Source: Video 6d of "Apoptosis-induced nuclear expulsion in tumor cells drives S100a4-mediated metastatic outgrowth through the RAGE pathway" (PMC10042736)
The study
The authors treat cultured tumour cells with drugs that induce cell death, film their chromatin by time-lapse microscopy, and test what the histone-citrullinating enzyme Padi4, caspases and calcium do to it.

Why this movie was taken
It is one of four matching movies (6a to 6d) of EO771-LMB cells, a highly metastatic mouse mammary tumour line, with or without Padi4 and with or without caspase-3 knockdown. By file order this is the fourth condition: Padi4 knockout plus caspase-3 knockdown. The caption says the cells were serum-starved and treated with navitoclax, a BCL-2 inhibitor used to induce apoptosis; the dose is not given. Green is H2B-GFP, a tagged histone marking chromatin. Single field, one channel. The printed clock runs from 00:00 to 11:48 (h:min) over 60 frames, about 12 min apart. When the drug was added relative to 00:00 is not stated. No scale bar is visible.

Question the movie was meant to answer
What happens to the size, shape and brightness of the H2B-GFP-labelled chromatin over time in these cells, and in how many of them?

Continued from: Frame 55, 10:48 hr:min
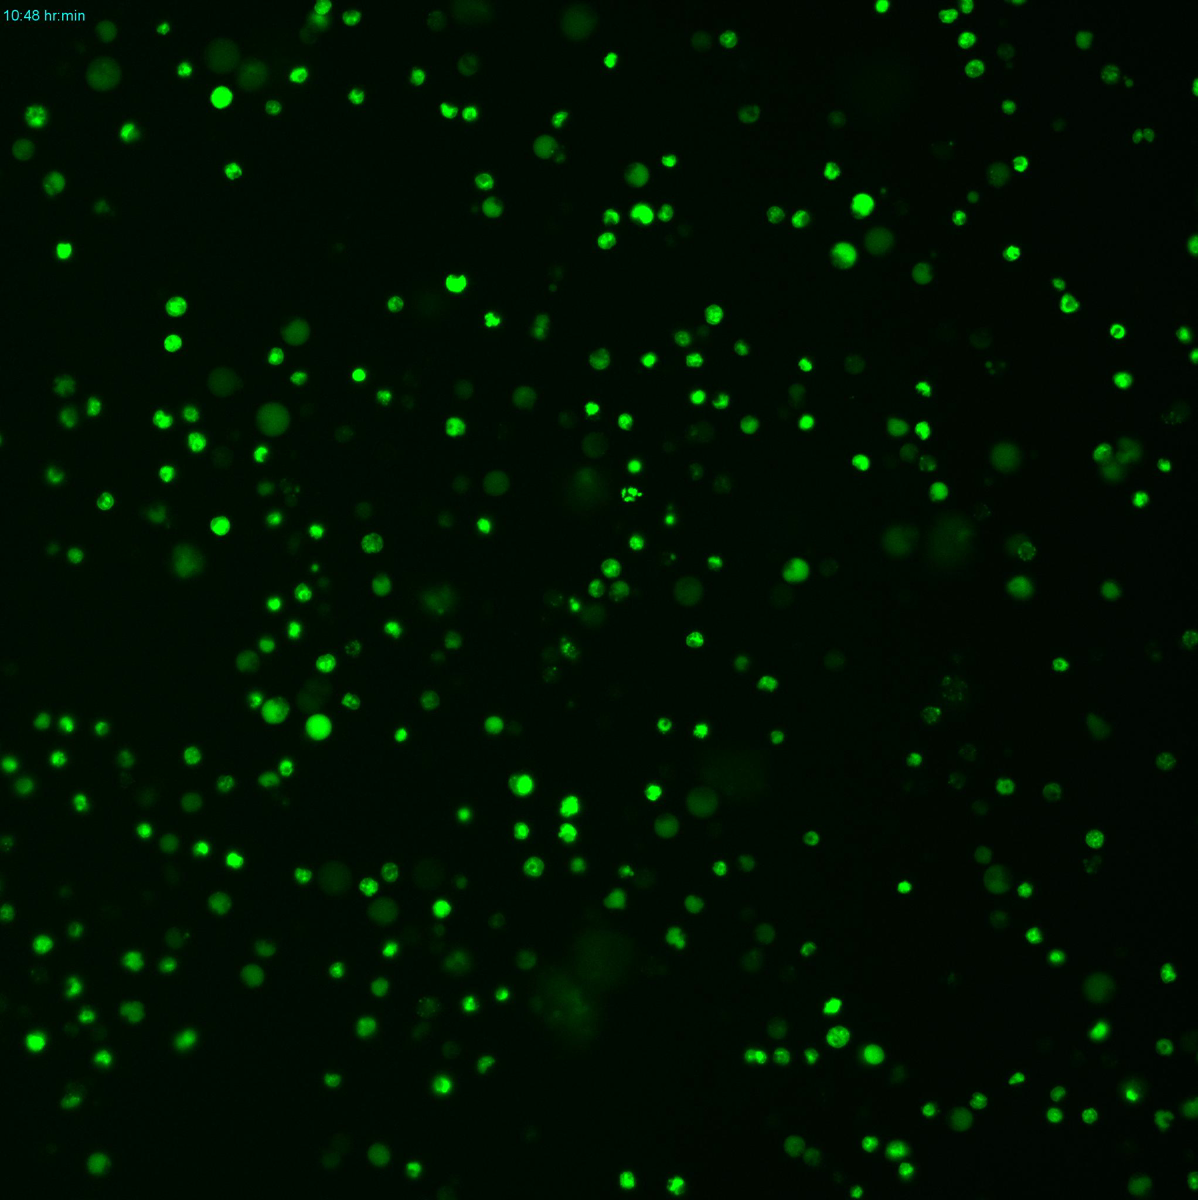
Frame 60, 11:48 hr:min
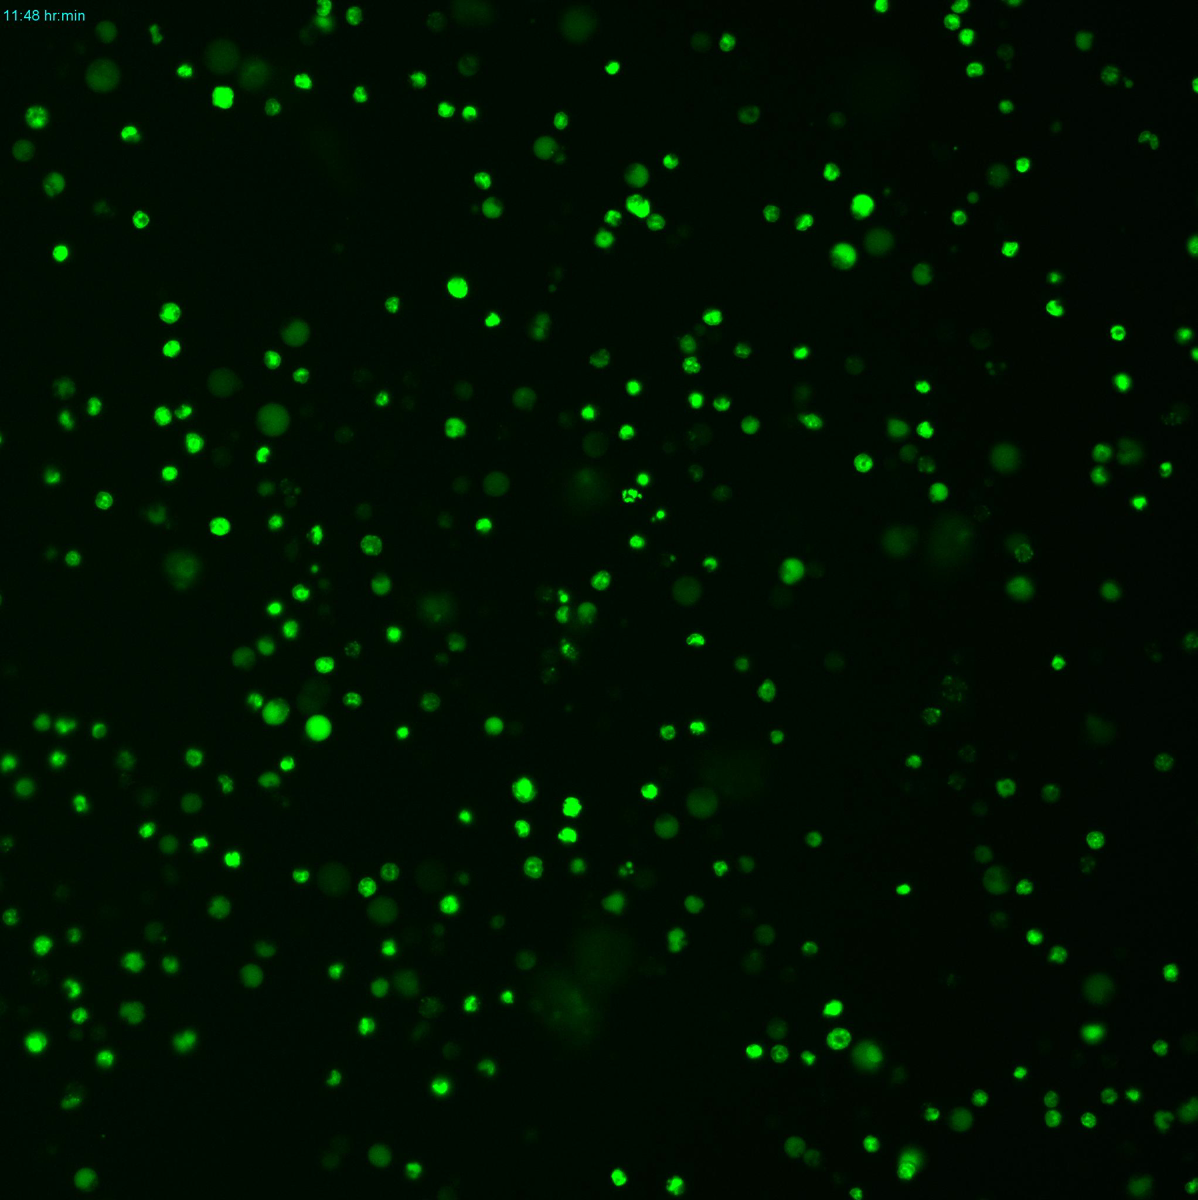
Cells are still losing compact chromatin one at a time at the end of the movie. In the upper left, a tight bright ball that had not changed for hours was gone by 11:00, leaving a very faint round trace with less than a tenth of its signal. It probably ruptured and shed its histone, though detachment is possible. In the lower right, a bright compact body broadened into a diffuse haze step by step over about an hour, so not every cell's swelling is complete within one interval. In the upper left, a large bright nucleus keeps changing outline from frame to frame, lobed and then round again, which gives no clear sign of breakup.

The three cells near the right edge remain separate, and the one that had dimmed is bright and sharp again, so it had probably moved in focus rather than swollen. The upper-centre nucleus looked uniform at 11:12 and was deeply notched again from 11:24 to 11:48, which supports the turning-cup reading. The central beads never mixed.

After nearly 12 hours, discs, beads, compact masses and unfragmented nuclei coexist, so only some cells have swollen. If both perturbations worked, neither Padi4 nor full caspase-3 is essential for fragmentation or swelling. This movie alone cannot show whether either changes their frequency.

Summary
Navitoclax blocks BCL-2 proteins, so primed cells can permeabilise their mitochondria and activate caspases and nucleases. H2B-GFP reports only the chromatin outcome. At 00:00 most of about 420 chromatin bodies were single nuclei, with a few already fragmented or clumped. From 00:12 cells began dismantling nuclei individually, through rings, crescents, compact balls or beads, and by 01:36 beaded nuclei were common. From 00:36, and often by 02:00-02:48, compact or fragmented chromatin in some cells abruptly became large, dim discs, usually within one or two frames. A typical disc had about four times the compact area and a third of the brightness, so the label was mostly spread out at first rather than lost. Conversions were most frequent between about 02:00 and 04:40 and became rare after about 09:00. Some cells waited four to seven hours. A minority of discs or ruptured masses faded, while most discs persisted for hours. The swelling probably follows late membrane failure, which this movie cannot show. At 11:48 discs, compact masses, a few beaded cells and unfragmented nuclei coexisted. Residual caspase-3, caspase-7 or other nucleases probably drove the fragmentation.

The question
The movie answers this partly. In a subset of cells, chromatin condenses or breaks up, then expands, rounds and dims, as seen at 01:36 (beads and balls), 02:24-04:24 (conversion to discs) and 07:36-11:48 (persistent discs and late conversions). A strict automatic search found 42 in-place conversions, about one for every ten bodies visible at the start. Two thirds came by 04:36. This is a minimum, because touching cells and gradual changes are missed. Swelling is therefore possible if both perturbations worked.

In the companion movies, the same measure classed roughly a third of bodies as large and smooth at the end in the unperturbed line, a sixth with caspase-3 knockdown alone, 7% with Padi4 knockout alone and 6% here. That direction fits reports that tumour-cell nuclear expulsion depends on Padi4 (PMC12317086), and shows no clear extra effect of combining the two. The fields differ in cell density, brightness and movement, and each condition is one movie, so the comparison is only suggestive. H2B-GFP alone cannot separate expulsion from late lysis.

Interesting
1. Condensed cells wait for very different times, then swell or rupture abruptly. One pair of balls stayed compact from 02:00 to 03:48 and swelled together by 04:00. A ball right of centre waited from about 03:00 to 07:00, and a beaded cell in the upper right from 03:24 to 07:24. A membrane-failure threshold could set the delay; from other work, NINJ1 executes membrane rupture in lysis after apoptosis (PMC9754625). I am fairly sure of the timing, unsure of the cause. Imaging a calcium indicator and an impermeant DNA dye with H2B-GFP, with or without calcium chelation or NINJ1 loss, would test it.

2. Swollen cells differ in histone retention. Nearly all discs present at 04:24 kept their area and brightness to 06:00, and one very bright disc formed at 05:36-05:48 kept its signal to the end. By contrast, one clump swelled by 03:48 and was faint by 04:24, a mass lost at least three quarters of its signal between 09:00 and 09:12, and a ball lost over 90% between 10:48 and 11:00. Rupture size or how firmly histones stay on DNA could explain this. Confidence is moderate, because focus or detachment may contribute. Z-stacks with DNA and membrane dyes, plus released-histone assays, would separate these.

3. Some cells seem not to progress. The upper-centre nucleus switched repeatedly between notched and uniform from 06:24 to 11:48, so it was probably a cup or indented nucleus turning in a loose cell, perhaps not dying at all. The central beads never mixed; sealed blebs could isolate them. Confidence is low to moderate. A caspase-3/7 reporter, knockdown measurement and membrane label would test both.

